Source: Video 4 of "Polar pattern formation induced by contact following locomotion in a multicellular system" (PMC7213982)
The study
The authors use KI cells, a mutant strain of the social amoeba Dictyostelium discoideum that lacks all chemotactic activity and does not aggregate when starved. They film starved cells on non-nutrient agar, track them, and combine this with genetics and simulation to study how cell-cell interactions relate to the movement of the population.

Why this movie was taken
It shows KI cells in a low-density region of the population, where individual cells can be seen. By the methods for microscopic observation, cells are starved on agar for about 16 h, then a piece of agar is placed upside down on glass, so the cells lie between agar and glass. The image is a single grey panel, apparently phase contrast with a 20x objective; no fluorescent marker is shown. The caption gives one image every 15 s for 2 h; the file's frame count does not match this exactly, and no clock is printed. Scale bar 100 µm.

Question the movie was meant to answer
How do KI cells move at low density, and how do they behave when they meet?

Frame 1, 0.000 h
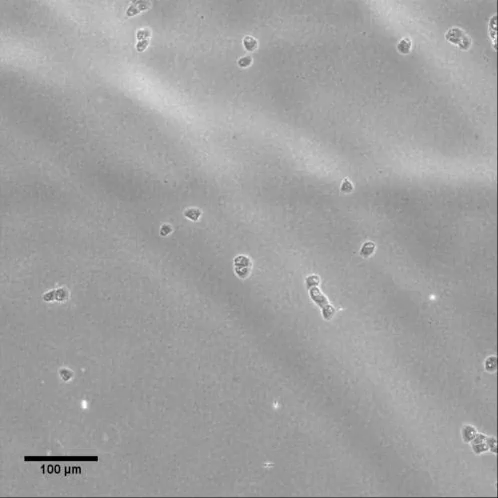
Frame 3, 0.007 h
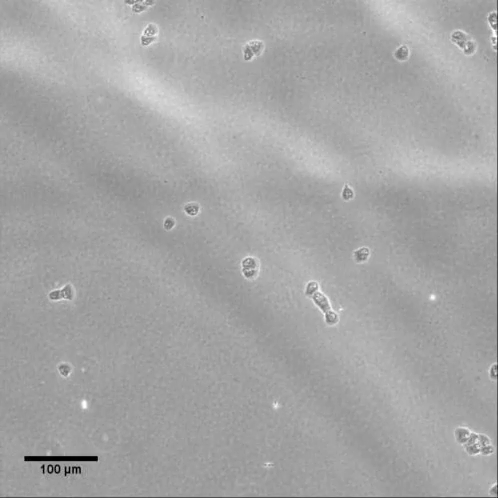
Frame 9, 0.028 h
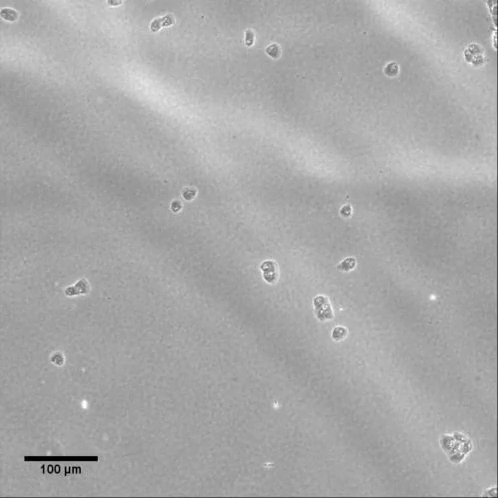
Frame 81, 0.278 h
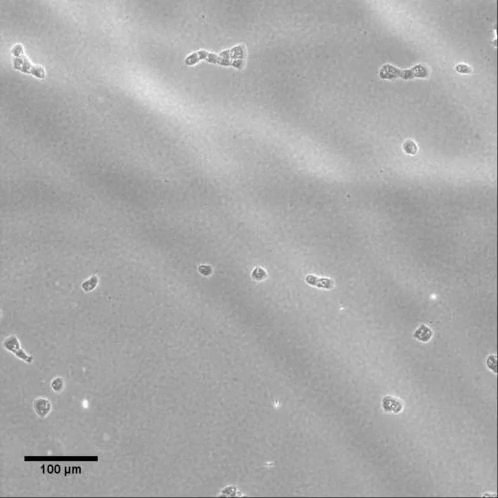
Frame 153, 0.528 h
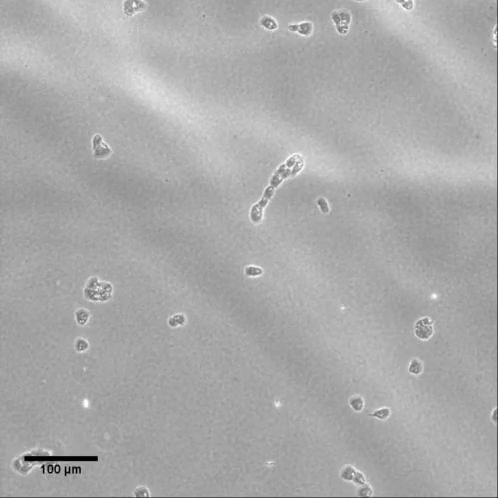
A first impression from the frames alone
Successive, unconnected cells pass over nearly the same path minutes apart, which could be trail following. Seen: the leader-follower pair near the left edge at 0.000 h crawls toward mid-field. At 0.111 h a lone cell lies almost exactly where the pair began, and at 0.170 and 0.226 h it passes close to positions the pair had left about 6-7 min before. A third, elongated object (one cell or a tight pair) is near that same starting place at 0.226 h and near the next path points at 0.278-0.399 h. At 0.340-0.399 h a further cell lies behind it on the same line. The objects are separated by several cell lengths with no visible link. The lone cell stays within roughly one cell width of the pair's path to mid-field, although it wanders across it. Inference: in cells without chemotaxis, this could mean a deposited trail (adhesive or membrane material), a groove left under the agar, or a heading inherited from one train that broke up outside the field. The notes treat the lone cells as independent and assume steering only by contact, so a trail would be a second coordinating cue. Against it, another lone cell coming from above meets the pair's fresh path around 0.278 h and moves on without following it.

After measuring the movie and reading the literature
Separated amoebae reuse the same narrow paths
In one film of sparse amoebae that cannot follow chemical signals, cells minutes to more than an hour apart often travel along the same few-micrometre-wide curved paths, in either direction, which contact between cells cannot explain; what marks the paths is not known.

KI amoebae cannot follow chemical gradients, and the source paper explains their coordination by contact: a cell that touches another's tail follows it. The first reader saw separate cells pass over the same ground and suspected a trail.

The observation holds. After removal of duplicate frames and tracking of every object, the lone cell shares a 193 um stretch with the earlier pair, with a median offset of about 2 um, six to seven minutes behind. The third object is on the lone cell's path in 48 of 48 frames, and the fourth on the third's in 14 of 14 before it turns away. A cell arriving from the right then retraces the pair's path the opposite way for 189 um, which a heading inherited from one train cannot explain.

It is not confined to this corner. In 105 minutes there are 130 shared stretches of at least 50 um with a lag of at least three minutes, involving 72 later tracks of 212, against 22-42 when the older paths are flipped; 37 exceed 100 um against 0-6. Directions are 69 same and 61 opposite. Three of three time blocks show it. The overlaps are not independent, and all come from one preparation. Reuse continues at lags over an hour with slow decay. One cell crossed the reader's path without following, and cells meeting paths steeply mostly cross them.

What steers the cells is untested. If earlier cells lay trails, later cells should do the turning; they did not measurably do so more (4.4 against 2.5 degrees; bends p=0.87). Paths unvisited for half an hour gained followers at 3-10 minutes but showed no peak at 10-20 minutes. Routes shift in x with in-focus specks rather than the blurred agar bands, but y agrees poorly. Cell-like loops and hairpins make me favour tracks made by cells, about even odds; pre-existing fine grooves or fluid channels remain about 40%. Pair statistics cannot separate a non-fading trail from a groove.

The paper's text and the figures opened (2, 4, 4 supplement, response 1) do not report it; Figs 1 and 3 were not opened. The nearest paper opened shows that Dictyostelium leaves membrane trails and migrasomes, without showing reuse in the passages read. Trail guidance is known elsewhere (abstracts). What is left as new is the two-way path reuse itself. Other movies cannot test it. Cells on uncrossed agar and glass, with deposits labelled, would decide.

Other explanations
1. Pre-existing grooves, scratches or liquid-film channels between agar and glass: about 40%. For: two-way use, slow decay, no difference in who turns, similar later use of previously visited and unvisited points. Against: cell-like loops; routes do not visibly follow the blurred agar bands, though fine relief would not be seen. Pair statistics cannot separate fixed routes from non-fading trails.

2. Common heading from one broken train: under 5% in general. For: the first four objects move the same way. Against: 61 of 130 overlaps are opposite and lags reach 91 min.

3. Contact following or thin tethers: under 5% in general. For: the third and fourth objects nearly touch. Against: opposite travel and long lags.

4. Chance: under 1%; flips and shifts give 3-6 times fewer.

5. Tracking artefact: low. Duplicates removed, drift corrected, named tracks checked by eye. One cell cut into several tracks and returning on itself may add overlaps; not quantified.

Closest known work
Nearest opened: PMC12887596 (keyword passages; 2026). Dictyostelium leaves copine-labelled trails, retraction fibres and migrasomes, including under agar and in chains marking a migration path. Same: a candidate material trail in this species and a similar geometry. Differs: in the passages read no later cell is shown to use them. What is left as new: reuse of narrow paths by separate cells in both directions; not a demonstration that those trails cause it.
PMC3725511 (keyword passages): KI solitary waves and end-to-end adhesion; no path reuse in passages returned.
PMC7213982 (source, opened).
Abstracts only, not opened: PMC8257581 (migration guided by long-lived spatial memory), PMC10431708 (fibroblast membrane tracks guide cancer cells), PMC9091308 (vesicle-rich trails of breast cancer cells), PMC4881031 (stigmergy in Myxococcus between medium and glass). Same idea; other organisms.

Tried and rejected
- Who turns: later cells meeting an older path (n=107) against earlier cells meeting a future path (n=119), 4.4 against 2.5 deg, intervals include zero.
- Staying over 40 um after meeting at 20-45 deg: 41% of 22 against 14% for mirrored continuations; earlier cells, 41% of 29 against 7%. For all angles above 20 deg, only 14% of 107 against 7.5%. So the method detects staying, but equally for both orders in time. At 70-90 deg, 4% against 4%.
- Bends at overlap ends: no significant difference, n=38 and 31; at lag below 20 min 8 of 10 joining cells bend more, p=0.38. A modest effect would be missed.
- Age decay: weak.
- Visited against unvisited points: similar, large errors, and no visit peak for unvisited points at 10-20 min.
- Drift of routes: x agrees with in-focus specks, y poorly; which surface carries the specks is unknown.
- Other movies: too crowded or too short.
- Not run: joining broken tracks into cell lineages; fresh substrate; deposit labelling.

